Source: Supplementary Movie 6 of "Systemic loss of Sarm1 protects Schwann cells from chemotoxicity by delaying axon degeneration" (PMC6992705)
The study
The authors make zebrafish that lack Sarm1, a protein studied for its role in injured axons, cut the sensory axons of the lateral line with an ultraviolet laser in living, anaesthetised larvae, and film how axons, Schwann cells (glia) and macrophages respond.

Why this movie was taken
It is one of a pair of movies (wild type and Sarm1 mutant) of the injured region of the nerve. By file number and text this is the Sarm1 mutant; the file carries no descriptive caption and no label in the frames, so the genotype is not independently confirmed. The line is Tg[gSAGFF202A; UAS-GFP; SILL:mCherry]: Schwann cells are green (GFP), lateral-line sensory axons red (mCherry). Three stacked panels, apparently: merge on top, green channel in the middle, red channel at the bottom. In Movies 1-3 proximal is left and distal right; this is not stated for this one. Spinning-disc z-stacks; the methods give 10 or 15 min per stack in general, but the interval here is not stated. 71 frames, no clock or scale bar.

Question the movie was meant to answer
How do the Schwann cells next to the wound and the axons behave over time after the nerve is cut?

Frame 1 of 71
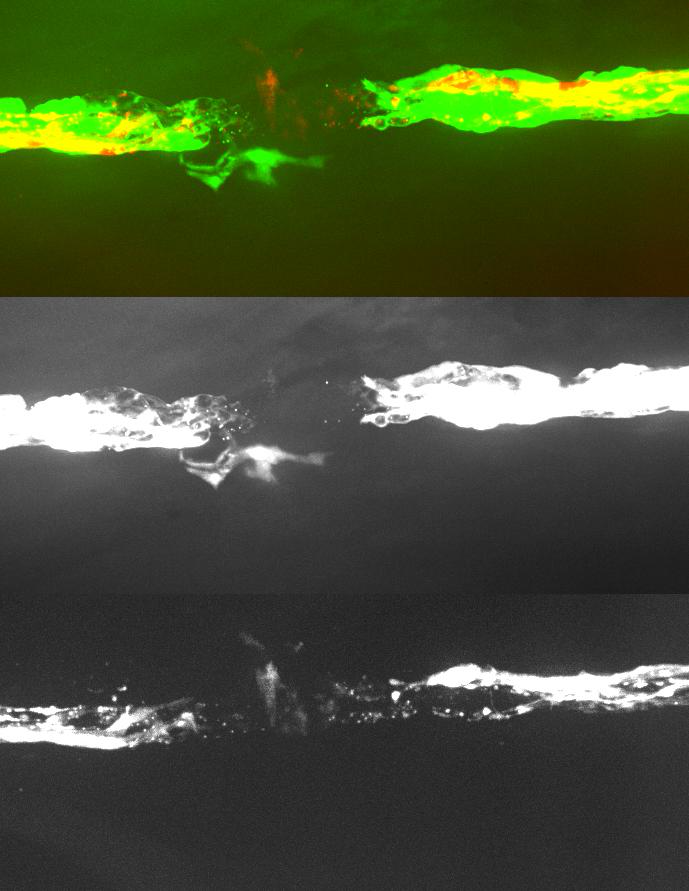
The lateral-line nerve is a bundle of sensory axons wrapped by Schwann cells, carrying signals from the neuromasts of the trunk to cell bodies in a ganglion near the head. The axons rely on those cell bodies for labile survival factors such as NMNAT2. From other work, when supply stops, Sarm1 becomes an active NADase, drains axonal NAD+ and drives the severed part to fragment; Schwann cells and macrophages then help clear it. This fish is presumably a Sarm1 mutant, so the test is whether distal axons outlast the cut, and how the glia beside them respond.

The nerve is already severed: neither the Schwann-cell GFP nor the axonal mCherry runs continuously across the gap. Schwann cells at both edges are frayed and vacuolated, probably from laser damage, and mCherry beads and faint patches, likely axon debris, lie between them. Away from the wound, mCherry axons remain largely continuous in both stumps. That fits protection by Sarm1 loss, but equally a cut too recent for degeneration, so one frame cannot decide. By analogy with the earlier movies, the left stump is probably proximal. A branched GFP-positive cell lies alongside the gap, perhaps a displaced Schwann cell.

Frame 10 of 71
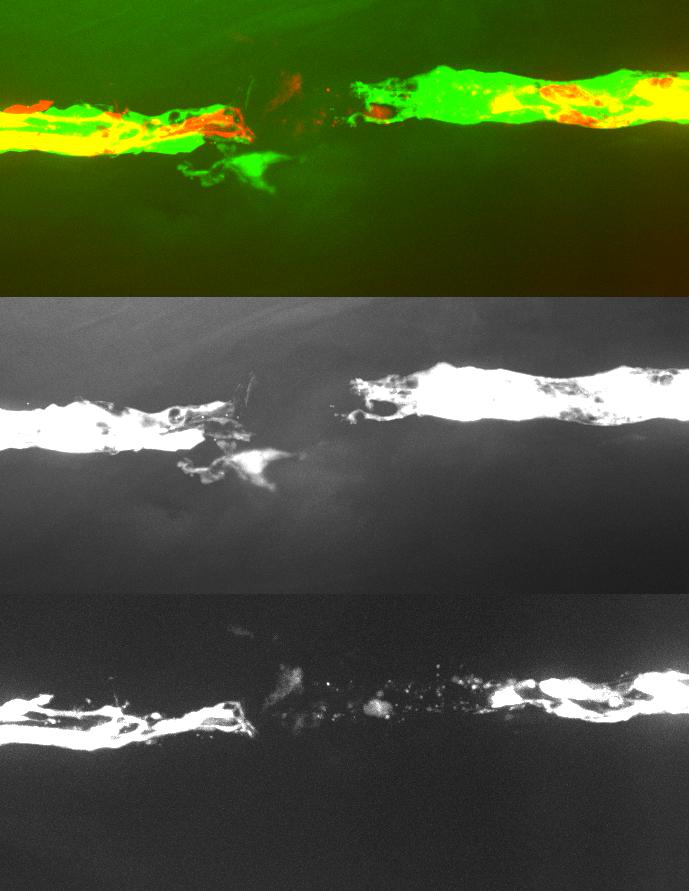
The two stumps now behave in opposite ways. In the left stump the axons rebuild their tips. Faint processes already probe past the solid Schwann-cell margin by frames 3-5, and from about frames 6-7 the ragged, beaded ends consolidate into thick mCherry strands behind them. By frame 10 the axon tips lie about a third of the way from that margin to the opposite one. That is probably early regrowth from axons still joined to their cell bodies, which strengthens the reading of this stump as proximal.

In the right stump the axons draw back from the wound, thickening into blunt swellings and leaving beads behind, while Schwann-cell GFP stays near its original edge. The glial tube therefore outlasts the axons at its mouth. Farther away the severed axons remain continuous, so this looks like local dieback or retraction, not wholesale fragmentation; without a time scale, Sarm1 protection is still unproven.

By frame 10 a rounded mCherry body occupies a GFP-free hollow in that edge, possibly an unlabelled macrophage holding axon debris, or a Schwann-cell phagosome. The branched GFP-positive cell reshapes its processes without bridging the gap.

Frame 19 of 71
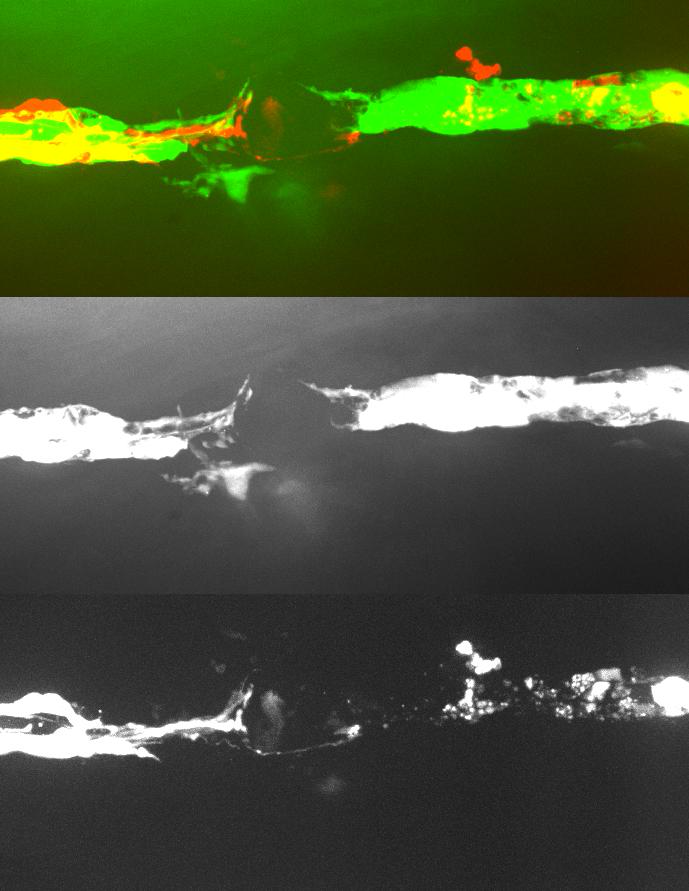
The severed axons in the right stump are now breaking up. The swollen strands of frame 10 become clusters of round mCherry beads from about frames 12-13, first near the wound and then farther along, until mainly one large swelling at the field edge stays solid. Lasting protection is not what this nerve shows: severed lateral-line axons normally persist in zebrafish Sarm1 mutants (PMC7382949), and in this study's labelled mutant movie they remain as thick strands for most of 13 hours. Either a Sarm1-independent loss is at work, or the genotype assignment is wrong.

The Schwann cells survive, remaining GFP-bright around the beads, with dark vacuoles that may be phagosomes. The mCherry body leaves its glial hollow by frame 11, favouring a mobile macrophage. Another mCherry-filled mass appears outside the nerve at frame 17 and changes shape, probably also a macrophage carrying debris.

Meanwhile a left-stump axon sends a thin branch across the gap by frame 13, reaching the opposite Schwann-cell edge around frame 16. It has no detectable GFP along it, so this axon crosses ahead of any glial bridge. Off the nerve line the order is reversed: a Schwann-cell process rises from the left stump by frames 10-11, and axon mCherry fills in along it by 12-15.

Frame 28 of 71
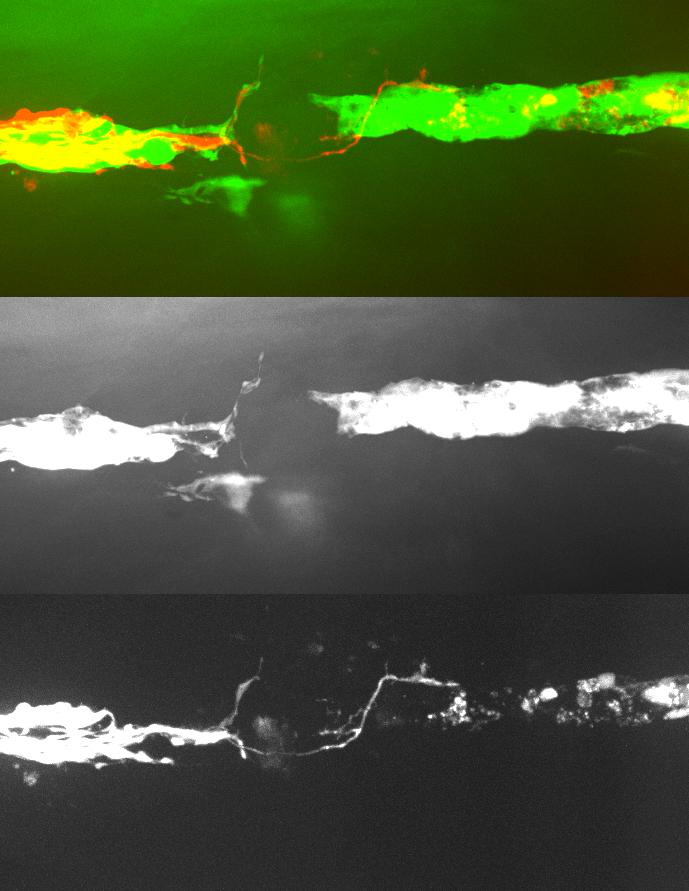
The pioneer axon has now chosen a path along the distal Schwann cells, after a false start. Its tip first runs along one flank of the right stump, reaching farthest around frame 23. By frame 25 that branch is gone and the tip has splayed into short processes at the glial edge. By frame 27 it has crossed the stump's mouth to the opposite flank, where it forks, and by frame 28 one branch has turned distally along the Schwann cells to the nearest debris. This looks like growth-cone search and pruning, probably guided by adhesion to glia or matrix; projection cannot show whether it runs on or inside the tube.

The gap still lacks a GFP bridge. A second proximal axon branch extends with a Schwann-cell process but veers away from the nerve line.

Meanwhile the last large axon swelling shrinks and breaks up from about frame 25, so degeneration is now nearly complete in view. The debris-filled mass beside the nerve shrinks and disappears by frame 25, consistent with a macrophage moving off, but beads persist among intact Schwann cells.

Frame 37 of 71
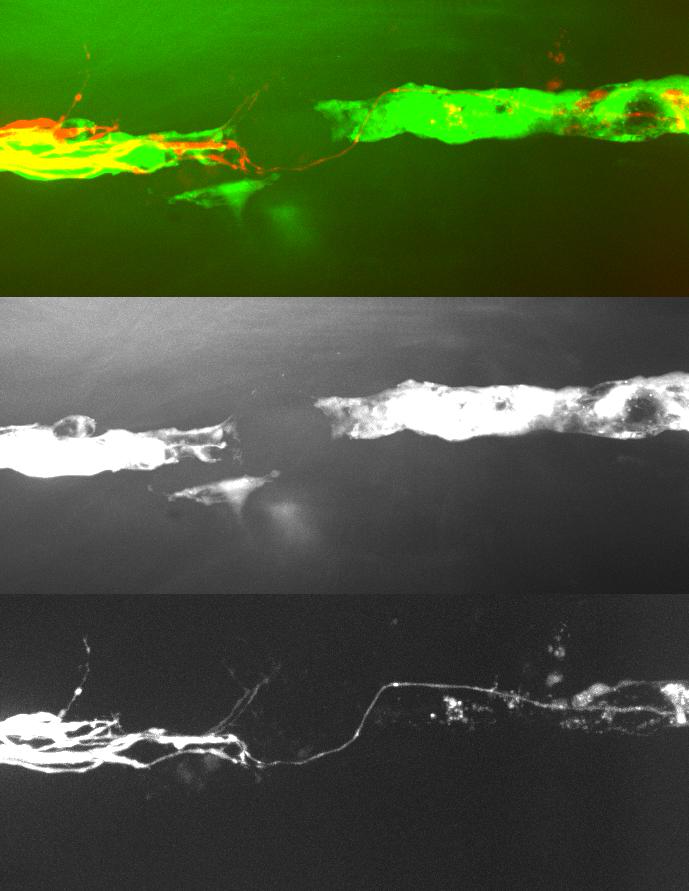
The pioneer axon has found the distal Schwann-cell column and is now growing along it, in bursts. From the first debris at frame 28 its tip advances quickly to the next cluster by 29, pauses there and splays through frames 30-31, then moves on by 32-33; by frame 37 a thin continuous mCherry axon runs to the field edge. The searching and forking seen at the stump's mouth give way to directed extension, probably because the surviving glia or their matrix offer an adhesive track. Residual debris may slow the tip but does not block it. The crossing segment thins but persists without a GFP bridge, although the displaced GFP cell extends a process close to it in projection.

Other proximal axons sprout off course. The earlier stray branch splits into fine filaments and persists as its accompanying Schwann-cell process retracts; another grows out sideways from about frame 34.

Distally, the large debris clusters thin out, and by frame 37 a GFP-poor hollow opens among the Schwann cells, with grainy mCherry material around it. This could be an invading macrophage or a large glial phagosome.

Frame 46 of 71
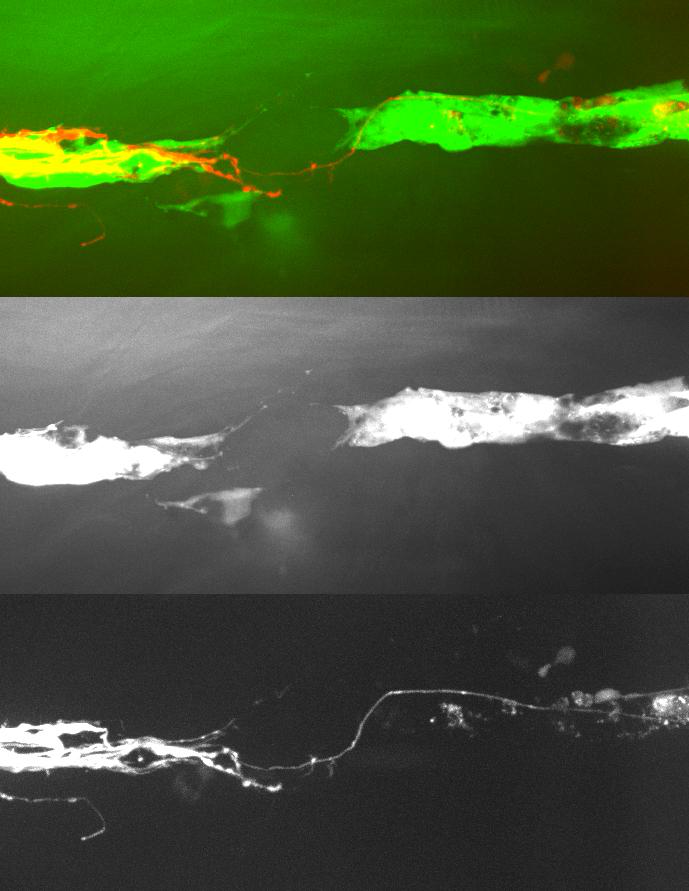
The regenerating nerve now keeps its successful connection and tests other routes. The pioneer axon stays continuous across the gap and along the distal Schwann cells, with varicosities and short side twigs on the crossing segment. From about frame 43 a second proximal axon tip advances beside it, reaching a beaded end in the gap by frame 46. Whether it will follow the pioneer is unclear.

Off-course sprouts are less stable. The sideways sprout lengthens to about frame 41 and is gone by 45, while another leaves the opposite flank and is already hooked by 43-44. The stray branch at the tip swells at frame 43, then fades to fragments. A thin, beaded Schwann-cell process extends along that same line by 46, but the gap remains unbridged and the distal glial edge draws back slightly.

Distally, the round hollow becomes an irregular GFP-poor zone by frame 39, suggesting a deforming, possibly phagocytic cell. Rounded mCherry bodies persist there, and one outside the nerve keeps changing shape, probably a debris-laden macrophage. Clearance is still incomplete.

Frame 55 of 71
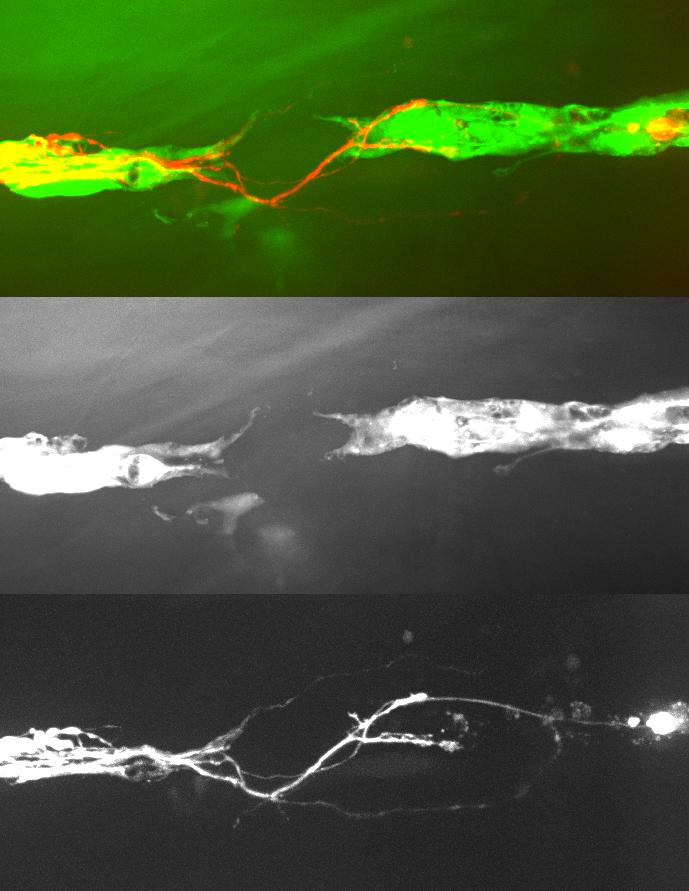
The pioneer axon has become a path for followers. The second proximal axon, uncertain at frame 46, joins the pioneer's crossing segment by frames 47-48 and climbs it to the distal Schwann cells by about 51. There it swells and divides. By 55 one thick tip tracks the pioneer along one flank, while the other reaches the nearest debris along a separate route. The crossing is now a thick mCherry bundle still without a GFP bridge, so later axons probably use axon-axon adhesion, then glial contact. Followers fasciculate with a pioneer in regenerating zebrafish motor nerves too (PMC6008306).

Guidance remains imperfect: a side branch at the bend lengthens to about 52-53, then shortens, while two thin axons extend distally outside the glial column, one on each side. By 55 a faint loop links the line of the lower one back to the distal column in projection.

Distally, the GFP-poor zone largely fills in by 51 and debris thins, consistent with a phagocyte leaving or Schwann cells closing over. By 55 a Schwann-cell process projects from the column. A bright mCherry mass also appears at the field edge, possibly a swollen axon tip or a debris-filled phagocyte.

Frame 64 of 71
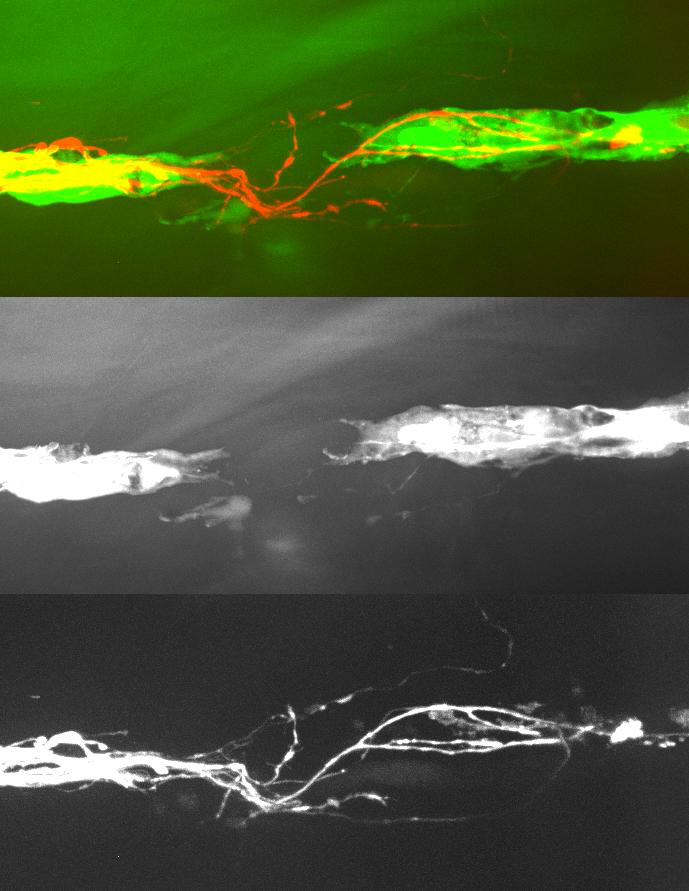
The regenerating axons are now re-entering the old nerve path as a group. The two follower tips, still near the first debris at frame 55, extend distally beside the pioneer and by frame 61 reach the point where the routes converge, so the surviving Schwann-cell column carries several parallel axons. More sprouts leave the crossing bundle: one takes the lower stray route by frame 64, and a thick, beaded one rises toward the upper route. The upper stray axon turns sharply away from the nerve by frame 63.

Distal Schwann cells send processes back toward the wound. One lengthens from frame 55 to 63 close to the looping stray axon in projection, suggesting glia following an axon; another extends from about frame 58. The proximal glial process retracts by about frame 58, while axons keep growing there. Axons still lead, and no GFP bridge spans the gap.

The bright mCherry mass separates into lumps, regroups and shifts toward the wound, which favours a debris-laden phagocyte over a growing axon tip.

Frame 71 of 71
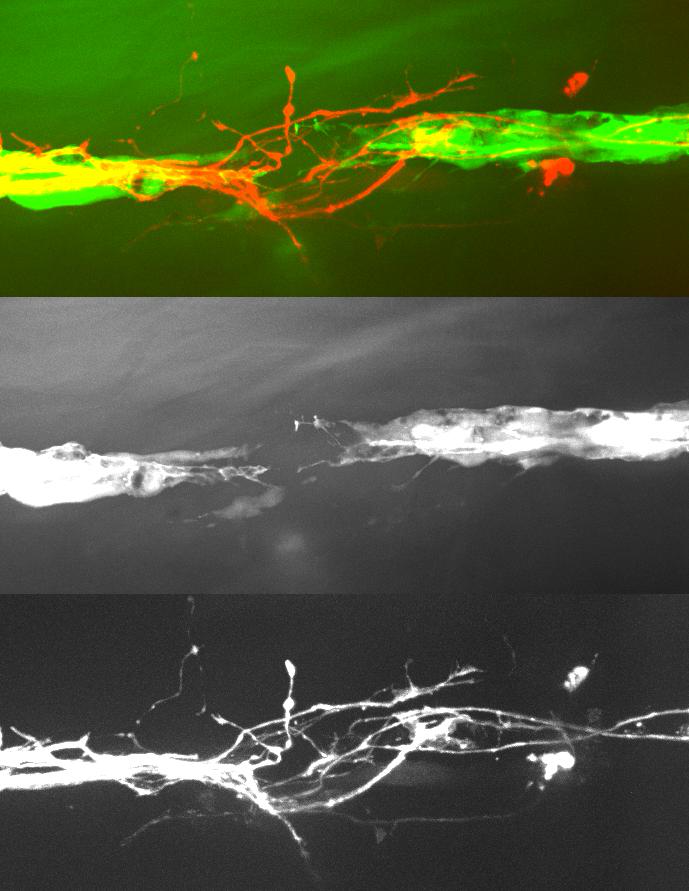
By the end, the regenerating nerve sends several axons on past the old wound, and glia are starting to close in behind them. From frame 65 a thick axon tip pushes beyond the point where the routes converge and reaches the field edge by about 67; a second forms a parallel route there by 68-69, so the pioneer no longer runs alone in the distal column. The thick axon on the lower route abandons its stray course, turning toward the distal Schwann cells by 66 and entering the column by 67-69, where it spreads into a webbed, growth-cone-like tip. Other errors are pruned or reused. The rising sprout forks, peaks around 69-70, then shortens to a bulb by 71; the upper stray axon loses most of its distal loop, yet thicker axons follow its remaining shaft. New off-course sprouts also appear.

Schwann-cell processes extend into the gap from about frames 66-67, first from the distal column, where one thin process reaches the rising sprout in projection by 68, and then from the proximal stump. They narrow the gap without visibly joining, so the successful crossing remains axon-first.

The mCherry mass moves to the nerve's flank by 65, and by 70-71 separate masses lie on opposite sides, supporting debris-laden macrophages moving off, though no macrophage marker is present. Sarm1's role cannot be read from this nerve alone.

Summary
Lateral-line sensory axons depend on their cell bodies, so a cut separates axons able to regrow from severed axons that can degenerate, while Schwann cells persist on both sides. Times are frame numbers, because the interval is unstated. At frame 1 axons are largely continuous in both stumps. By frame 10 proximal (left, inferred) axons rebuild their tips past the glial margin as distal ends swell and draw back. Distal axons bead from about frames 12-13, near the wound first, and are almost wholly fragmented by 28. Meanwhile a pioneer axon crosses the gap (13-16), searches the distal stump's mouth (19-28), then follows the Schwann-cell column, pausing at debris (30-31), to the field edge by 37. Followers join it from about 47-48, re-enter the column by 61 and reach the field edge from about 67, while stray sprouts are pruned, redirected or kept. Debris thins; mobile masses, probably macrophages, lie outside the nerve by 70-71. Schwann-cell processes narrow the gap from about 66 without visibly joining.

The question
The movie answers the descriptive question clearly in part. Schwann cells beside the wound survive, become vacuolated, extend and retract short processes, and form no visible GFP bridge by frame 71 (frames 1, 19, 55, 71). Severed axons fragment after a lag (10-28), whereas proximal axons sprout, cross and regrow along the distal glia (13-37, then 47-71). It does not reveal Sarm1's role. Genotype is unconfirmed, and fragmentation is not the persistence reported for severed axons in zebrafish Sarm1 mutants (PMC7382949) or seen in the study's labelled mutant movie (Movie 2). In Movie 5, the unlabelled partner and presumed wild type, severed axons also fragment, by about frame 23, so the pair does not show a protected and an unprotected nerve. Either protection fails here or the genotype assignment is wrong. Projection also hides whether axons run inside the glial tube.

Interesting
First, axons cross ahead of any detectable glial bridge, and followers then use the pioneer (frames 16-55). In Movie 5 the order is reversed: Schwann-cell processes span the gap by about frames 42-43 and axons follow along them by 44-46. Published lateral-line work also describes both orders: glial bridging first, with axons stalling until then (PMC4457030), and axons crossing before Schwann cells seal the gap (PMC4214607). The difference may reflect wound geometry or chance rather than genotype; one nerve each cannot say. Dim GFP-negative support cells also remain possible here. Ablating the pioneer before followers arrive, labelling fibroblasts and matrix, and scoring the order in many genotyped fish would test this.

Second, the pioneer searches at the stump's mouth, then extends along the distal glia through remaining debris with only a short pause (28-37). Surviving Schwann cells may supply a guidance track without complete clearance, although earlier work linked faster regrowth to debris clearing (PMC4457030). The switch is clear, its cause only probable. Ablating distal Schwann cells, or blocking phagocytosis, would separate glial guidance from clearance.

Third, a GFP-poor hollow opens in the distal column (37), fills in by 51, and debris-filled masses later lie off its flanks (70-71). Phagocytes may temporarily displace Schwann cells, which then close over. I am moderately sure about mobile phagocytes, but less sure that they made the hollow. An mpeg1 macrophage reporter with three-dimensional imaging, and macrophage depletion, would test it.

